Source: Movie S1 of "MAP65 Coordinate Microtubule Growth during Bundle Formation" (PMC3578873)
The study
The authors rebuild microtubules and microtubule bundles outside cells from purified proteins, and combine TIRF microscopy with a computer model to ask whether two plant crosslinking proteins, Arabidopsis MAP65-1 and MAP65-4, affect microtubule dynamics.

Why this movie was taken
It is the control without any MAP65, for comparison with movies containing MAP65-1 or MAP65-4; measurements on individual microtubules also feed the model. There are no cells. Tubulin is from bovine brain. Red marks stable seeds (Alexa 568 tubulin, assembled with GMPCPP and biotinylated so that they attach to the neutravidin-coated glass). Green is Alexa 488 tubulin, supplied in solution with GTP, and reports microtubule assembled from the seeds; the colours are as the paper describes for its no-MAP65 kymograph. Each microtubule has a plus end and a minus end, not labelled here. The stage was kept at 32°C. Single panel. The printed clock, read as min:s, runs from 00:02 to 19:52, about 10 s per frame over 120 frames (the caption says 0.2 fps, which does not match this spacing). Scale bar 10 µm.

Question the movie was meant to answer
How do the two ends of individual microtubules behave over time when no MAP65 is present?

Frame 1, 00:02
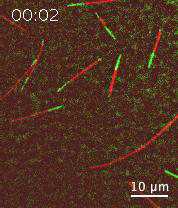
Purified brain tubulin is assembling onto stable seeds here, with no cell and no MAP65 to influence it. Each seed is a GMPCPP microtubule held to the glass by biotin and neutravidin; because GMPCPP hydrolyses very slowly, the seed persists and serves as a fixed template. Free GTP-tubulin adds to both seed ends. After incorporation its GTP is hydrolysed, so the new lattice is thought to be stabilised mainly by a GTP-rich cap at its tip. Losing that cap causes catastrophe, rapid shrinkage that can run back to the seed or end in rescue. The movie asks how often, and how fast, each end switches between these states without a crosslinker.

Assembly was already under way before the clock started. Most of the shorter seeds carry one extension of about 4–5 µm, while the opposite end has only a stub, up to about 1.5 µm, or nothing clear. In other work with pure tubulin the plus end grows faster, so the long extensions are probably plus ends. Their similar lengths suggest a shared start and similar growth rates, with few long shrinkages so far. The visible end of the long curved seed is bare: it may not have elongated, or may already have shrunk back. One frame cannot show which tips are growing.

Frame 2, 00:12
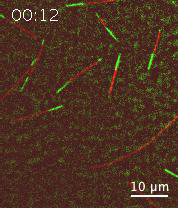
The longer extensions are holding their length or growing slightly, and none undergoes clear catastrophe. Most tips advance by no more than about 0.5 µm in 10 s, close to what this image can resolve. That fits growth of one to a few µm/min, but one interval cannot give a reliable rate. The short, upper diagonal microtubule gains most, nearly 1 µm; its faint tip may exaggerate this, although growth does fluctuate as tubulin binds and leaves. The opposite stubs change little, consistent with slower ends, presumably minus ends. GTP-tubulin addition is probably still outpacing cap loss at most of the longer ends.

At the upper left edge, a seed appears to slip lengthwise by about 3 µm, bringing part of an extension into view while its neighbours stay put. It may be loosely tethered, so this is movement rather than assembly. The dimmer seeds probably reflect bleaching or focus; they do not show that GMPCPP lattice was lost.

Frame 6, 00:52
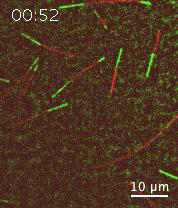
One microtubule has gone through catastrophe while most of its neighbours kept growing. The long extension of the short, upper diagonal microtubule loses about 1 µm by 00:22, and its remaining 4 µm are gone by 00:32, a rate of at least 20 µm/min. Such a collapse fits loss of the GTP cap, exposing GDP lattice that peels apart until it meets the stable GMPCPP seed. By 00:52 a stub of about 1 µm suggests regrowth from the seed. Its opposite extension survives and lengthens slightly, so the two ends switch independently.

Other long extensions gain roughly 1.3–2 µm in 40 s, or 2–3 µm/min. On the long diagonal microtubule, the shorter end adds about 1 µm, so presumed minus ends do grow.

The upper left seed keeps sliding lengthwise, supporting weak tethering; with no motors added, flow or diffusion probably moves it. A neighbouring sliding microtubule also loses its lower extension, probably by depolymerisation, though leaving the TIRF field could contribute.

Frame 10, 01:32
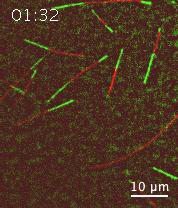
Growth dominates this interval, and no extension undergoes a complete catastrophe. Most long extensions add about 1.8–2.3 µm in 40 s, roughly 2.7–3.4 µm/min, so GTP-tubulin is probably renewing their caps faster than hydrolysis erodes them. On the short upper diagonal microtubule, the end that collapsed has regrown from about 1 to 2.6 µm, at about its neighbours' rate. That confirms regrowth: the GMPCPP seed survived as a template, so this end restarted from the seed rather than being rescued partway.

The presumed minus ends are slower and uneven. The long diagonal microtubule's shorter end adds about 1 µm, the rightmost seed gains a short stub at its formerly bare end, and the long curved seed's visible end stays bare, perhaps because initiation is slow. The upright central microtubule stalls and may lose about 0.5 µm in the last 10 s, too little to call catastrophe.

The upper left seed slides about 2 µm, then settles by 01:12 while its extension keeps lengthening, so sliding and assembly are separate.

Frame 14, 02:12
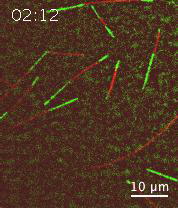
Catastrophe now interrupts growth on three long, presumed plus ends, which shows that caps can fail stochastically without MAP65 while neighbouring tips persist. The upright central microtubule, already stalled at 01:32, loses about 4 µm of its 5.7 µm extension by 01:42 (about 24 µm/min), then lengthens to roughly 2.7 µm by 02:12. Regrowing the remaining stub from the seed within 10 s would be unusually fast, so this may be a rescue partway. However, this seed is nearly twice as bright as its neighbours, so two microtubules may lie side by side here, and the stub may belong to a second, shorter one. The horizontal seed's extension stalls near 7 µm until 01:52, drops to about 2.4 µm by 02:02, and is gone by 02:12, leaving the GMPCPP seed. Such pauses may reflect a thinning cap. At the left edge, the loosely held seed's 4 µm extension vanishes by 01:52 while the seed stays visible, favouring depolymerisation.

Other long ends gain about 1.1–1.9 µm (1.7–2.8 µm/min). A lower extension appears abruptly on the sliding neighbour, more consistent with re-entry into view than growth, so its earlier loss may also have been movement.

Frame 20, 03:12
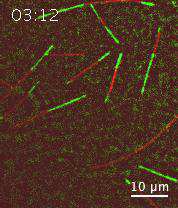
Catastrophe strikes the longest presumed plus end while assembly continues on most others. The long diagonal microtubule holds a 9 µm extension until 02:22, loses about 4 µm by 02:32 and the remaining 5 µm or so by 02:42, roughly 25–30 µm/min. Shrinkage stops at the GMPCPP seed, as expected after cap loss on GDP lattice. The opposite end survives, so the failure is local to one tip. That seed end then stays essentially bare, with at most a tiny stub by 03:12. The horizontal seed also shows no clear regrowth, so restarting can lag, probably because early assembly on a seed end is unfavourable.

Several long extensions gain about 2 µm in 60 s, and the upright central microtubule's upper end keeps pace. Its new lattice is clearly brighter than the longer extension it carried at 01:32, as expected if two microtubules now grow side by side from a paired seed. Its opposite stub lengthens more slowly.

The lower extension on the sliding neighbour disappears at 02:42 just as that microtubule slips about 2.5 µm toward the field's edge, favouring movement out of view over depolymerisation.

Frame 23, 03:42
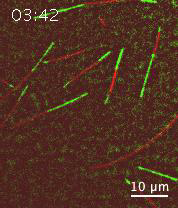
Both ends of the short upper diagonal microtubule now undergo catastrophe, leaving only its GMPCPP seed. The upper extension, about 4 µm, is gone by 03:22 (at least 25 µm/min), while the lower one is still near 6 µm; that one falls to about 2.7 µm by 03:32 and vanishes by 03:42. The staggered timing suggests two separate cap failures close together by chance. The short first extension shows that even the less dynamic-looking end can collapse completely.

On the long diagonal microtubule, the end that collapsed at 02:42 resumes assembly: its tiny stub advances about 1.4 µm in 30 s (2.8 µm/min), so it lagged on the seed, then grew at a typical plus-end rate. Its opposite end advances roughly half as fast, supporting the polarity assignment. Most other long tips gain 0.8–1.3 µm.

The horizontal seed pivots about 20° around one end, suggesting few tethers; a stub at the swinging end may have been hidden by the crossing microtubule. The sliding neighbour at the left edge shifts bodily, so that is movement, not assembly.

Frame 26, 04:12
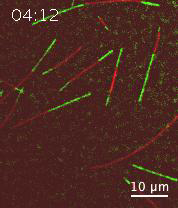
Regrowth from stable seeds dominates this interval, but one catastrophe is hidden in the brightness of the upright central microtubule. Between 03:52 and 04:12 the tubulin signal on its upper extension falls by about half, first in the outer part and then next to the seed, while the outermost tip stalls without retreating. Neighbouring extensions do not dim. Its seed is also about twice as bright as most others, so two microtubules probably lie side by side and one has collapsed beside a surviving partner: even aligned tips fail independently without MAP65.

On the short upper diagonal microtubule, stripped at both ends by 03:42, the lower end carries about 1 µm of new lattice by 04:02 and slightly more by 04:12, while the upper end stays bare. The lag before regrowth therefore differs even between two ends of one GMPCPP template.

The horizontal seed swings roughly another 20°, clearing the crossing microtubule and confirming that its stub is a real extension. That stub grows from about 1.3 to 3 µm, so assembly continues while the weakly held seed pivots.

On the long diagonal microtubule, the restarted lower end gains about 1.5 µm (3 µm/min) against 0.4–0.5 µm opposite, again supporting the polarity assignment. At the left edge, sliding and a fading extension make length changes ambiguous.

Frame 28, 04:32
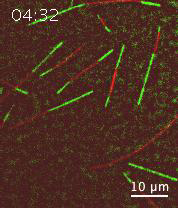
Every clear presumed plus end is growing in this interval, and none shows catastrophe, so their GTP caps are probably being renewed faster than they are lost. The restarted end of the long diagonal microtubule, its lower-left neighbour and the right-hand microtubule each add about 1 µm in 20 s (roughly 3 µm/min). The upright central microtubule's upper end also adds about 1 µm, so its stall was a pause that resolved into growth. Opposite ends gain 0–0.5 µm.

On the short upper diagonal microtubule, the lower end lengthens to nearly 2 µm and the previously bare upper end probably now has a small stub, consistent with a longer delay before restarting.

The horizontal seed has almost stopped pivoting, yet its extension still adds about 0.8 µm. The upper left microtubule's long extension swings about 10° near its seed junction, as expected if only the seed is tethered. At the left edge, a faint microtubule slides several micrometres outward, so its changed position is not evidence of depolymerisation.

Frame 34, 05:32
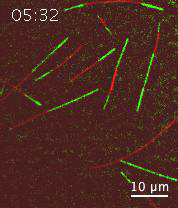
Two long, presumed plus ends undergo catastrophe while most neighbouring tips keep growing. On the long diagonal microtubule, the restarted lower end reaches about 5 µm by 04:52, loses 2–3 µm by 05:02 and the rest by 05:12, and stays bare on its intact GMPCPP seed. This is the same end that collapsed at 02:42, so one template supports repeated growth and collapse. Its opposite end survives, gaining about 0.6 µm.

The arched microtubule at the top edge carries about 16–17 µm of new lattice until 05:12, then loses about 11 µm by 05:32, over 30 µm/min. Whether the remaining 5–6 µm is still shrinking or has been rescued is unresolved. On the short upper diagonal microtubule, the lower end grows to about 3.7 µm; it looks shorter at 05:32, but its seed dims with it, so focus is a likelier cause than catastrophe.

Other presumed plus ends add about 1.5–2 µm in 60 s, slightly slower than before; their opposite ends add 0.7–1.1 µm. The formerly horizontal seed now lies still beside the long diagonal and its extension gains about 1.7 µm. A different seed, at the far left, slides about 3 µm inward while its extension gains about 1.9 µm, so assembly tolerates the movement.

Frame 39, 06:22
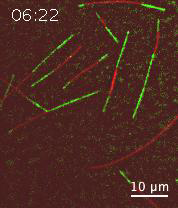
Catastrophe affects both classes of end here, not just the presumed plus ends. On the long diagonal microtubule, the slower upper end holds about 6 µm until 06:02, loses roughly half by 06:12, then stays near 3 µm, suggesting a pause or rescue partway. Its lower end meanwhile restarts after about a 40 s lag and reaches 2.5 µm.

The arched microtubule's remaining 5–6 µm is gone by 05:42, so it was not rescued; the seed end carries about 1 µm of new lattice by 06:22. At lower right, another long end retreats about 14 µm by 06:02 (26–33 µm/min) and leaves the field, favouring steady GDP-lattice disassembly.

On the short upper diagonal microtubule, the lower end reaches 5.4 µm. Several plus ends gain 1.8–2.2 µm. The far-left seed slides further inward, and its extension reaches the lower-left microtubule by about 06:02 and advances little afterwards; contact may hinder it, but one encounter cannot show that.

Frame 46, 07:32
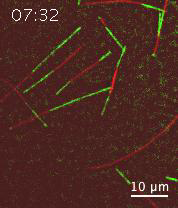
Catastrophe empties the longest remaining presumed plus end while most other plus ends keep growing at about 2–2.5 µm/min. The right-hand microtubule's 18 µm extension starts shrinking after 06:32 and reaches its seed by 07:22. At a fairly even 20–25 µm/min, this GDP lattice shows no rescue; a tiny stub at 07:32 may be a restart. The upright central microtubule grows until 07:22, then loses nearly 6 µm in 10 s. Its remaining tip lies where the short upper diagonal's lower end has rested since about 07:02, but one frame cannot show whether contact stopped shrinkage. That diagonal's upper extension is gone by 07:02, with only a small stub by 07:32.

On the long diagonal microtubule, the upper end gains about 1.2 µm, confirming it was rescued partway; the lower gains about 2.5 µm. The far-left seed's extension crosses the lower-left microtubule's seed and lengthens, so any hindrance was temporary. At upper right, a microtubule arrives with its seed: sliding, not assembly.

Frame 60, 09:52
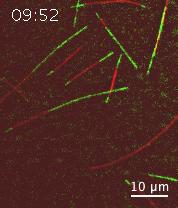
Repeated cap loss and reuse of seeds dominate this interval. The upright central microtubule's upper extension is gone by 07:52, so contact with its neighbour did not rescue it; its lower extension, about 5.5 µm, collapses separately between 08:32 and 08:42. Both ends then regrow, to roughly 3.6 and 2 µm. The far-left seed's extension shortens from 08:22 and is gone by 08:42. The long diagonal's left-hand neighbour, the formerly horizontal seed, loses nearly 10 µm by 08:42 and has regrown about 2 µm. The arched microtubule's right-hand extension falls to a stub of about 1 µm by 09:42. The long diagonal's lower end reaches 9.5 µm, then retreats to about 1.5 µm within the last 10 s (nearly 50 µm/min), its third collapse here.

The short upper diagonal's lower end advances once the upright extension disappears, gaining 6 µm (2.7 µm/min), so contact may have hindered it. The lower-left microtubule's tip sits at the upright seed until 08:42, then passes it. Its net 1.9 µm/min suggests that assembly continued, perhaps partly outside the TIRF field.

The right-hand microtubule's stub reaches 5 µm, confirming restart. Another extension overlaps its seed, so close alignment can occur without MAP65.

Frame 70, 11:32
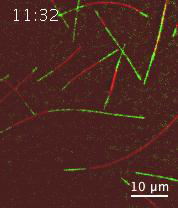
Growth and restart dominate this interval, with one complete new catastrophe. The upper left microtubule's 19 µm extension shrinks to about 5 µm by 10:12 and is gone by 10:22, at roughly 40 µm/min without rescue; its seed carries a new stub by 11:02. The long diagonal's lower end finishes its collapse to the seed, then regrows to about 2.5 µm.

Most other presumed plus ends gain 3–4 µm in 100 s (about 2 µm/min). The upright central microtubule's upper tip reaches the short upper diagonal and crosses it by 11:32, so contact does not block assembly.

The lower-left extension, crossing the upright microtubule, swings about 20° after 10:12 and clears its lower end while still growing. Without MAP65, this contact did not lock them together.

A segment of about 5 µm appears beyond the long curved seed between 10:52 and 11:02, too fast for assembly. It probably entered the TIRF field, so earlier "bare" readings there may have been wrong; a separate microtubule arriving is also possible.

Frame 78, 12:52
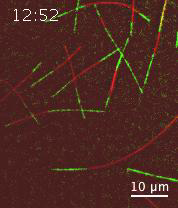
Catastrophe ends several long runs of growth, while most tips keep assembling. The lower-left microtubule's long extension reaches about 27 µm by 12:12, then loses about 12 µm by 12:52, accelerating to near 30 µm/min; its tip now lies at the upright microtubule's lower end, too briefly to call a stop. Its opposite extension, which had grown to the field's edge, is lost separately by 11:52. The vertical extension at the top loses about 4 µm in the last 10 s.

The extension overlapping the right-hand seed retreats by 12:22, exposing GMPCPP lattice, then holds for 30 s, so it paused or was rescued partway. The underlying extension persists, so overlap without MAP65 did not couple their fates.

A seed with a 9 µm extension slides about 25 µm from the upper left across several microtubules without being captured, as expected without crosslinkers.

The long diagonal's upper tip stalls on reaching the short upper diagonal, possibly through steric hindrance. The segment beside the long curved seed gains 3.5 µm at its free end (2.6 µm/min), supporting its identity as that seed's extension.

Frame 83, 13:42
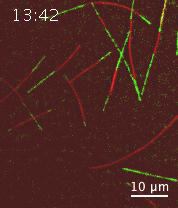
Catastrophe dominates this interval, clearing several tips without MAP65. The lower-left extension was not stopped by the upright microtubule: its remaining 15 µm disappears by 13:22 (about 30 µm/min), and only a small stub returns by 13:42. The long curved seed's extension shortens from its free end, about 10 µm to 5.5 µm by 13:02, and is gone by 13:12, confirming that it was attached to that seed. The vertical extension at the top is also gone by 13:12.

The long diagonal's lower end collapses a fourth time, gone by 13:32. Its stalled upper tip loses about 2 µm by 13:12, then holds; contact with the short upper diagonal may have favoured cap loss, but one case cannot show that.

The sliding seed moves another 9 µm or so while its 11 µm extension depolymerises to about 1.5 µm by 13:22. Another seed slides down roughly 15 µm from the top, and its leading extension comes to lie along the short upper diagonal's lower end, too recently to tell whether they stay together. Upright and right-hand tips keep growing, by 1–3 µm.

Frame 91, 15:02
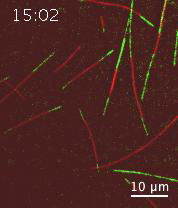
Catastrophe strips four more ends while other seeds restart, so seeds keep cycling individually without MAP65. On the short upper diagonal, the lower extension loses at least 5 µm by 13:52 and is gone by 14:22. The upper one, about 4.5 µm, follows by 14:42, leaving the GMPCPP seed almost bare until a lower stub appears by 14:52. The long diagonal's left-hand neighbour loses about 7 µm in 10 s around 14:30, then the rest. At far left, a 9 µm extension vanishes by 14:12.

The lower-left microtubule regrows about 2.5 µm (2 µm/min), and the long diagonal's lower end restarts to about 2.4 µm.

The seed that lay along the short upper diagonal slides on 10 µm, pausing from 14:12 to 14:52, so alignment did not capture it. Another sliding seed rests until 14:32, then moves over 10 µm. The right-hand tip gains only about 1 µm while touching the passing seed, possibly steric hindrance. The upright central microtubule's outer tip adds about 3 µm. Behind it, the extension is about twice as bright for 8–9 µm from the seed, which marks a second microtubule growing alongside from the paired seed.

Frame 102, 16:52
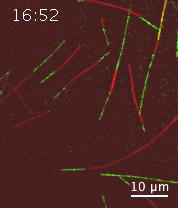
Catastrophe strips two more microtubules, while most other presumed plus ends grow at about 2–2.5 µm/min. On the seed that slid in from the top, now nearly stationary, the lower extension shrinks to a stub by 15:22. Its upper one, at least 17 µm long, is still there at 16:12, falls to 7.5 µm by 16:32 and is gone by 16:52 (near 30 µm/min, without lasting rescue). On the upright central microtubule, the brighter inner extension, about 9 µm long at 15:22, shortens from its tip and is gone by 15:52 (roughly 20 µm/min), while the fainter, longer one beside it survives. Two aligned microtubules therefore fail separately without MAP65. The lower-left microtubule loses both extensions in the last 20 s. The long diagonal's upper end retreats about 2 µm in that time, while its lower end has gained nearly 4 µm.

The left-hand neighbour restarts by 15:22 and adds about 4 µm. The right-hand tip gains 4 µm while overlapping the sliding seed, weakening my suggestion of steric hindrance.

The other sliding seed crosses the long curved seed and leaves uncaptured. At 16:12 the curved seed suddenly shows a 5.5 µm extension, too fast for assembly; it probably settled into the TIRF field, so "bare" there is unreliable.

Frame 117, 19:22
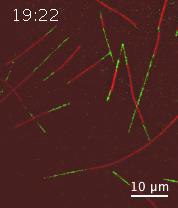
Catastrophe clears most of the longest extensions without MAP65, while other ends grow or restart. On the upright central microtubule, the lower extension holds about 10 µm until 18:52, loses about 5 µm by 19:02 and is a 2–3 µm stub by 19:12 (near 30 µm/min). The long upper one retreats from the field's edge from about 19:02, and the brighter, shorter extension beside it shrinks from over 6 µm to 2–3 µm between 19:12 and 19:22. The faint remainder of the longer one ends where it crossed the sliding seed's new upper extension, too recently to tell whether contact slowed it. The arched extension and the one overlapping the right-hand seed are also gone by 19:12; such timing may be chance.

Near the lower edge, a long extension loses about 19 µm by 17:22 (nearly 40 µm/min), then regrows. The long diagonal's left-hand neighbour collapses by 17:42, and the long diagonal's lower end a fifth time, by 18:32.

The formerly sliding seed grows about 2.6 µm/min above and 1 µm/min below, indicating that its upper end is plus. The lower-left microtubule regrows 6 µm (2.5 µm/min), and an extension crosses its seed and keeps growing. The long diagonal's upper tip stalls again at the short upper diagonal, whose lower tip grows past it.

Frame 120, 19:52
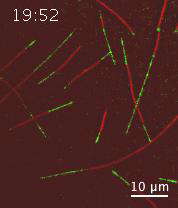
The upright central microtubule completes its upper-end catastrophe while its GMPCPP seed, probably a pair, slips from its old position. The remaining upper extension stays at 6–7 µm until 19:32, after sliding has already separated its tip from the neighbouring extension. It then falls to under 2 µm by 19:42 (roughly 30 µm/min) and is gone by 19:52, so contact gave at most a pause. The lower stub persists at 2–3 µm: either that end's shrinkage stopped before the seed, or the stub belongs to the second microtubule. The seed slides about 12 µm lengthwise; with no motors present, its tethers probably gave way. A seed that recently entered at the upper left also slides about 6 µm with its extension intact.

Elsewhere assembly dominates. The formerly sliding seed gains about 1.6 µm above and 0.7 µm below, supporting its assigned polarity. The long diagonal's lower end has restarted, while its upper tip remains stalled at the short upper diagonal.

To the end, without MAP65, the two ends of each seed switch largely independently: slow growth, rapid collapse, occasional rescue and regrowth, with no lasting capture of passing neighbours.

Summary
Stable GMPCPP seeds act as reusable templates from which both microtubule ends grow using GTP-tubulin. Hydrolysis is thought to leave GDP lattice protected by a GTP cap; when the cap fails, the end collapses, usually to the seed. At 00:02 most shorter seeds carried one long extension, and by 01:32 these were growing at about 3 µm/min. The first full catastrophe stripped the short upper diagonal's lower end by 00:32, and it had regrown by 01:32. From 02:12 on, growth, collapse and restart coexisted across the field. The long diagonal's lower end collapsed and restarted five times (by 02:42, 05:12, about 10:02, 13:32 and 18:32). Extensions over 15 µm were lost at about 20–45 µm/min, including the right-hand one by 07:22 and the lower-left one by 13:22. The upright microtubule is probably a side-by-side pair, and its partners collapsed at different times. Tips often crossed neighbours, and weakly tethered seeds slid past others without lasting capture. At 19:52 some ends were growing while the upright microtubule had just lost its upper extension.

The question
The movie answers this partly. Without MAP65, both ends show dynamic instability. The faster, presumed plus ends grow at about 2–3 µm/min, the slower, presumed minus ends at roughly 0.5–1.5 µm/min, and both collapse far faster than they grow. Rescue or pausing partway is uncommon. The clearest case is the long diagonal's upper end, which shortened only partway at 06:12, 13:12 and 16:52 while its lower end always collapsed to the seed; other presumed minus ends did collapse fully. The upright's apparent rescue at 01:42 may instead be a second microtubule's stub. The two ends usually switch independently: 02:22–02:42, 03:12–03:42 and 04:52–05:12 show this best. Polarity is inferred from growth rate, not labelled. Sampling every 10 s gives few points per collapse and may miss brief rescues, while sliding and parts lifting out of the TIRF field blur some lengths. Switching frequencies need kymographs of many microtubules.

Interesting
1. Restart lag varies, even between two ends of one seed. After both collapsed by 03:42, the short upper diagonal's lower end regrew by 04:02, its upper end only around 04:32. Early assembly on a seed end may be a slow, chance step. Confidence is moderate, since short stubs are hard to see. Test: measure lags on polarity-marked seeds across tubulin concentrations.

2. The upright seed is about twice as bright as most others, and its upper extension loses half its brightness at 03:52–04:12 and again by 15:52 while a fainter extension survives. Two aligned microtubules probably share this site and fail independently, a useful no-crosslinker comparison for bundles. Confidence is moderate to high. Test: repeat with pairs whose partners carry different labels, with and without MAP65.

3. The long diagonal's upper tip stalled at the short upper diagonal twice (12:52; 19:22–19:52), though other tips crossed neighbours. A neighbour close to the glass may block tip growth and perhaps favour cap loss; at rigid barriers, stalled tips undergo catastrophe more often than tips that slide along (PMC6035287). Confidence is low to moderate. Test: compare pause and catastrophe rates at crossings and on open glass, varying crossing angle and height.

